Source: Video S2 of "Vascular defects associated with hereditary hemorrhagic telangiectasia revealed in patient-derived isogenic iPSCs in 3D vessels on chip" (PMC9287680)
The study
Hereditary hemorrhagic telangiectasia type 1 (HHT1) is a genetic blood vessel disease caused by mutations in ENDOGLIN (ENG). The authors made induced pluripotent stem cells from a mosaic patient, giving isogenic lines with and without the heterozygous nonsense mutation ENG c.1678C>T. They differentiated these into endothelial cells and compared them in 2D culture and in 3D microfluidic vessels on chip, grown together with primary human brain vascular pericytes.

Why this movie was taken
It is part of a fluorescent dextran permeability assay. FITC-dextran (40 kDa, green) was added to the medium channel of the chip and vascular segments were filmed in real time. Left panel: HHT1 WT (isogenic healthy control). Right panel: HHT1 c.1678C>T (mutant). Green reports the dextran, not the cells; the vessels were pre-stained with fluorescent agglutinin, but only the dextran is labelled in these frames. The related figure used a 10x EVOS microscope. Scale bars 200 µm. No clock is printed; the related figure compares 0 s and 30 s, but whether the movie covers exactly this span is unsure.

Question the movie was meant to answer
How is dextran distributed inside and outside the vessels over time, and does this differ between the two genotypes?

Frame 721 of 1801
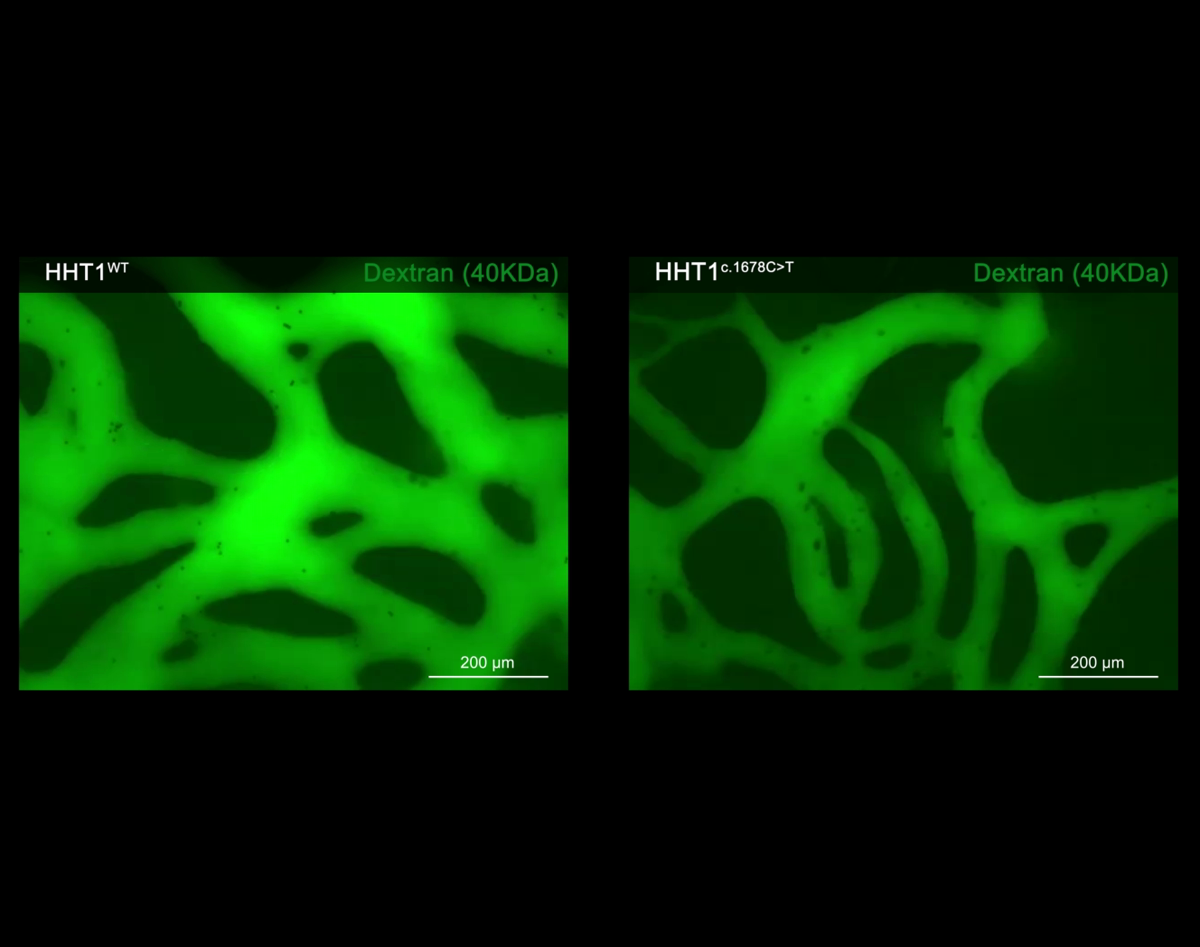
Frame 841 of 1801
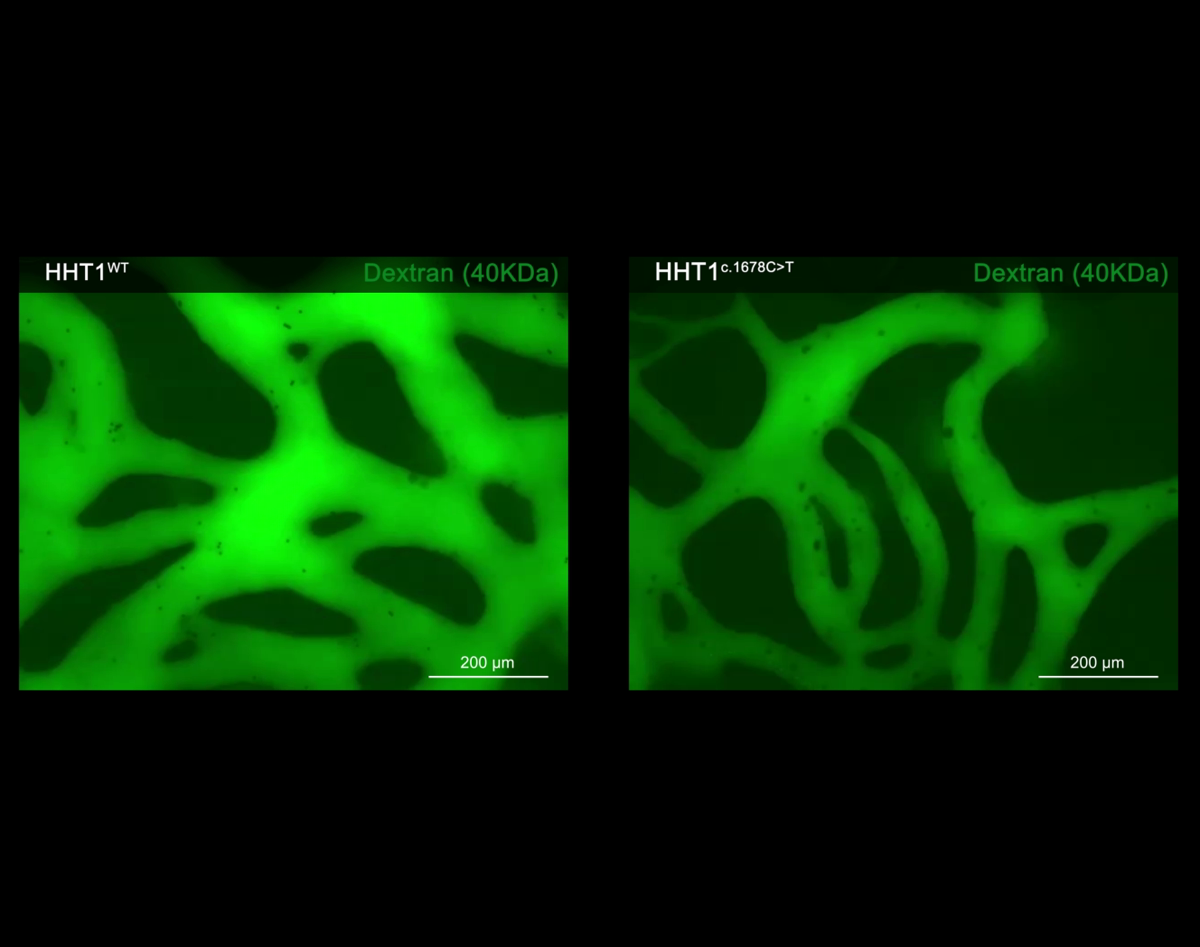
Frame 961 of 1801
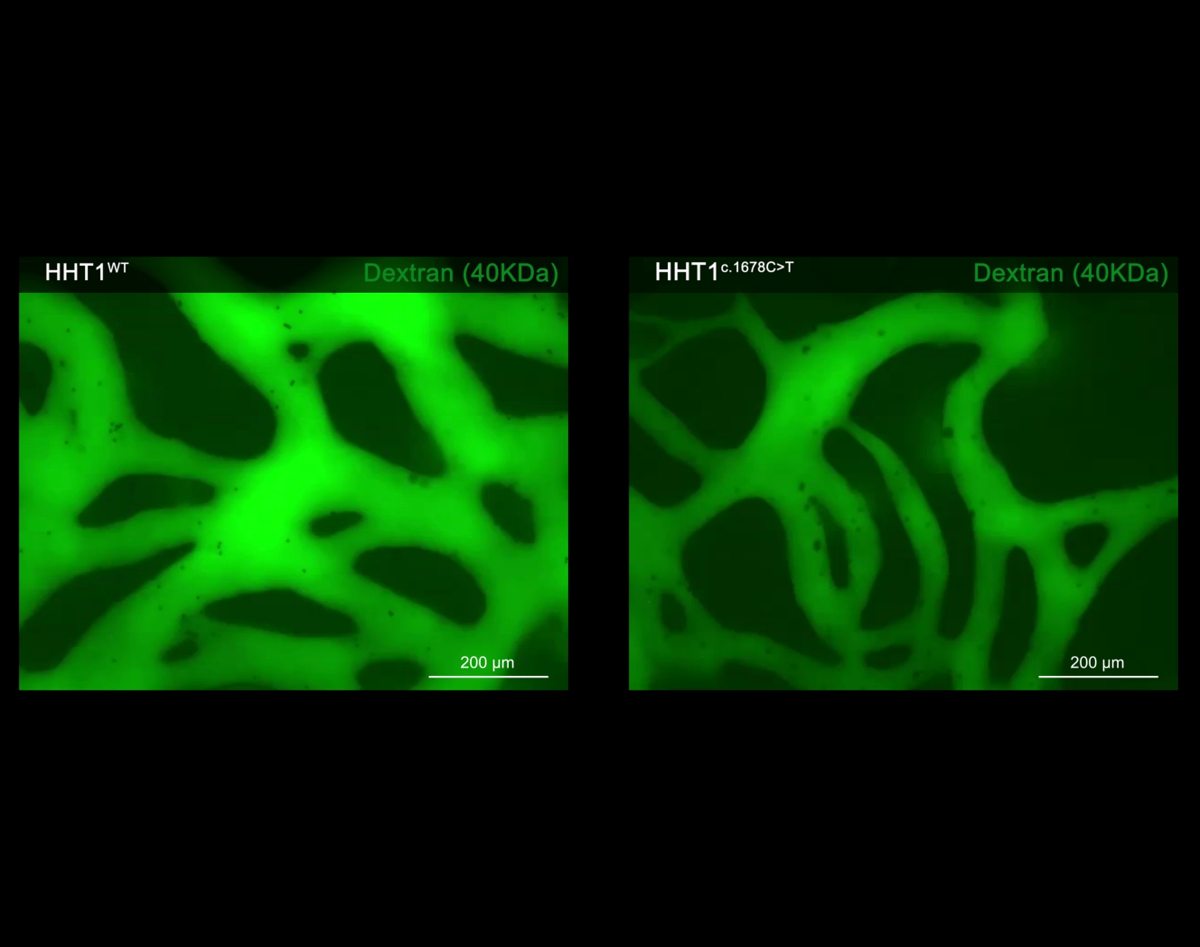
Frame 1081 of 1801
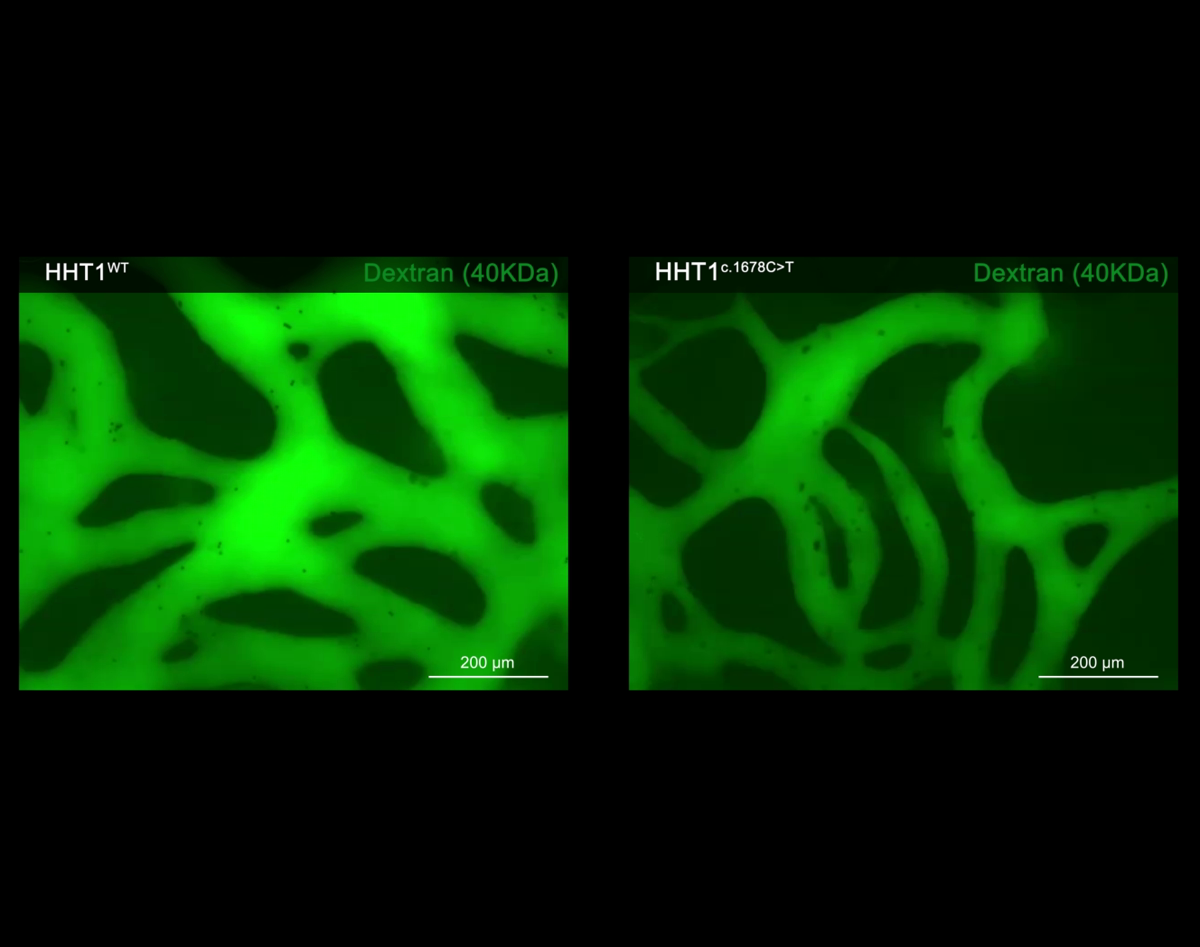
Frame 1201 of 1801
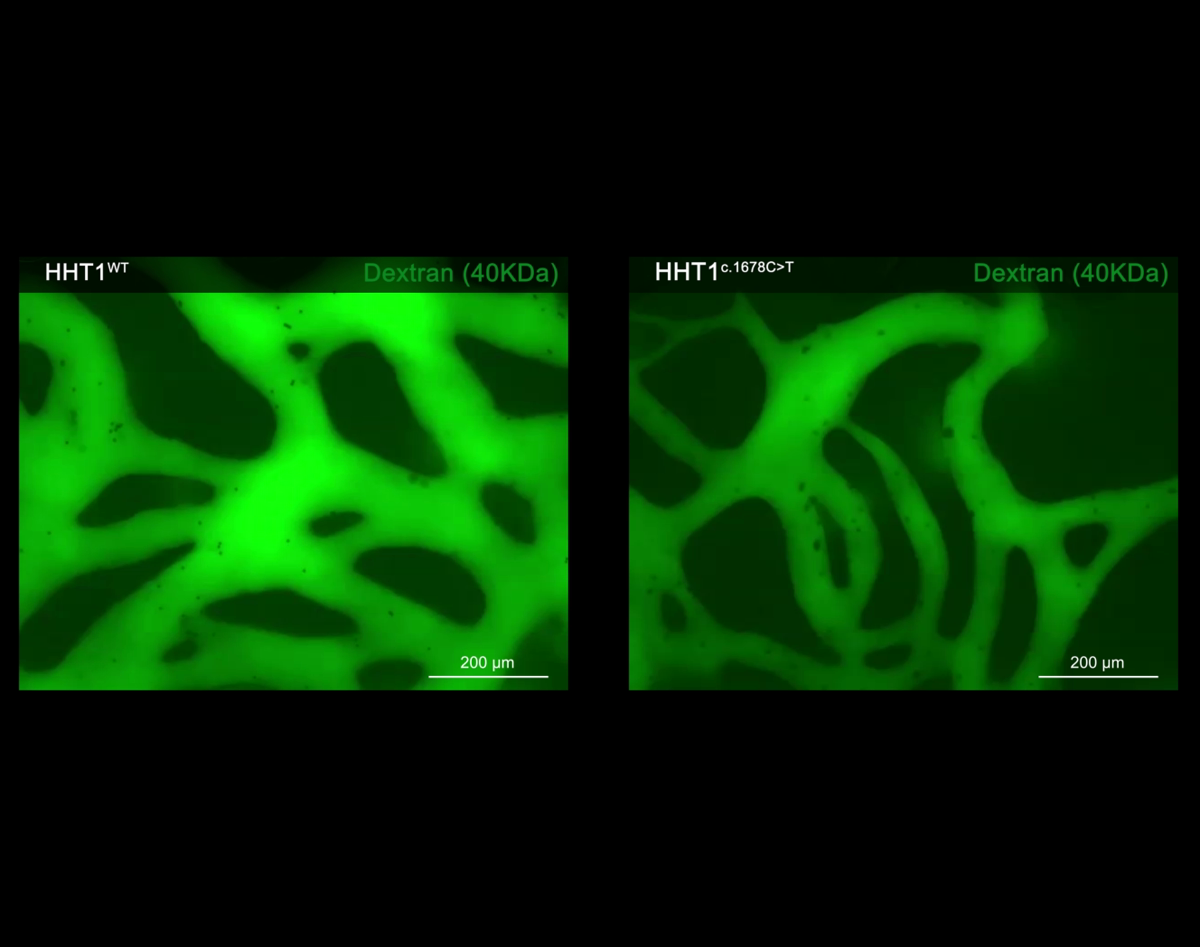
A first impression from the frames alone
Possible focal leak in the healthy control at a matrix island tip. Frames: in the close-up the tip starts dark, then shows a soft gradient reaching inward from one wall over some tens of micrometres, while the rest of the same island stays dark. By eye the gradient is still present and perhaps clearer after about frame 1200, when the control lumens have almost stopped brightening. The notes attributed it to scatter because its gain matched the lumens over one interval (frames 961-1081). Its restriction to one corner and late appearance leave a control leak open. This would mean focal leaks are not unique to the mutant.

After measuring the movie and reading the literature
Healthy vessel corner brightens; leak not proven
In the one healthy control field filmed, a corner of gel between two vessels brightens with tracer dye proportionally more than the vessels beside it and the bright zone widens, which could be a small local leak, but a hidden vessel filling above or below the corner would look much the same.

What decides this finding is depth, and the recording has none: it is widefield at 10x, with no z-stack or agglutinin channel for this field. The claim is therefore about 1 tip in 1 control field, with no second dextran movie to test it.

The brightening itself is real. The tip's brightness relative to the adjacent lumen rises from 0.363 to 0.418, and it rises against all four lumens measured, while the rounded opposite end of the same island stays at 0.26. Three of three other walls of the island are flat. Excess light grows 1.75-fold near the wall and 2.9-fold further in, while lumen excess grows 1.13-fold, and drift correction slightly strengthens this. A fixed halo from the neighbouring vessels would do none of these things, so the earlier note calling it scatter is not supported.

Some details of the original description were wrong. The tip is already brighter than the island centre in frame 1, 76 against 55, and rises throughout. The lumens keep brightening. The corner is not unique: 13 control clusters and 9 mutant clusters brighten beyond their field medians.

Whether the dye has left the vessel is less sure than I first judged. I took the faster growth away from the wall as a mark of spreading dye. Applied to every cluster, the same pattern appears in 5 of 7 scorable control clusters and 8 of 9 mutant clusters, one of which is a thin vessel loop that is simply filling. The pattern excludes a fixed halo but not a hidden filling vessel. Beside all 13 control clusters the lumen is still brightening, whereas at the two arrowed mutant leaks it is flat or dimming. The tip's rise is also uneven in rate, and its edge softens. In favour of a leak, the tip has a smooth deep gradient from the start, no second edge, and a rise far larger than its lumens'. I put a leak at about 0.45 and a hidden filling vessel at about 0.4.

The paper and its supplements do not mention a control leak. Figure 4B shows the gradient at T2 without an arrow, and Figure 4C already plots non-zero control permeability. Focal leaks in iPSC microvessels are known and have been counted in control and diseased vessels (PMC10623725). At most this is a new case of a known kind, about a quarter as strong as one mutant leak on a single line. It does not test the genotype difference. A confocal stack of this tip would settle it.

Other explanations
1. Out-of-focus vessel or sloping lumen over or under the tip, filling or dilating (about 0.4). For: rims and vessels visibly fill in this field; (182,490) has a plateau with an abrupt border; the mutant filling loop at (679,330) shows the same near/far pattern. Against: no second edge at the tip; adjacent lumens rise only about 12%, the tip excess 75% or more; known filling rims start near zero excess and brighten mainly close to the wall, whereas the tip has a deep gradient from frame 1. Not excluded.
2. Fixed scatter or blur scaling with lumen (about 0.05). Predicts constant ratio and equal growth at all depths; both fail. The slow rise of island centres (55>60) may be this.
3. Drift or local focus change (about 0.07). Drift correction strengthens the effect, but the tip edge softens more than two other edges.
4. Codec or display mapping (about 0.03). The gradient is also in the printed figure; display gamma is unknown.

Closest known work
Nearest: PMC10623725 (opened): counts focal leaks in iPSC-derived brain microvessels, control BBB versus tumour BTB, and reports more in BTB. Same kind of event; different cells, single tube, no HHT; the control count was not readable from the text. What would be left as new is only a candidate focal leak in the isogenic healthy control of this HHT1 chip (1 site).
PMC9287680 (source; opened): same field; reports mutant leakage only.
PMC6551886 (opened): no focal leaks near pericytes in iPSC brain microvessels; opposite result, other geometry.
PMC9636829 (opened): healthy iBMEC vessels without visible leak sites; isogenic iEC vessels about 60-fold more permeable.
PMC11252484 (opened): same lab's chip, 70 kDa dextran; local EC-layer disruptions with astrocytes but not in the double culture, which counts against a leaky double culture.
PMC8452600 (opened): same platform; leakier without mural cells.
PMC11213165 (opened): HHT-on-chip; cites the source's permeable vessels.
PMC6764995, PMC3131402 (opened): nothing matching in the passages read.

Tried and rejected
Fixed scatter, drift and ROI saturation as full explanations; late onset; uniqueness of the corner. My own near/far spread test as evidence specific to leakage: withdrawn, because a filling mutant vessel loop and other control clusters pass it. Among 4 hand-placed control sites, growth increased steadily with depth at 2 (tip, right-hand island) and not at 2 (182,490; bottom right). Intensity-matched pixels: uninformative. Exponential length fit: 31>47 um but not monotonic. Cluster counting: 13 control, 9 mutant, cannot be read as leak counts.

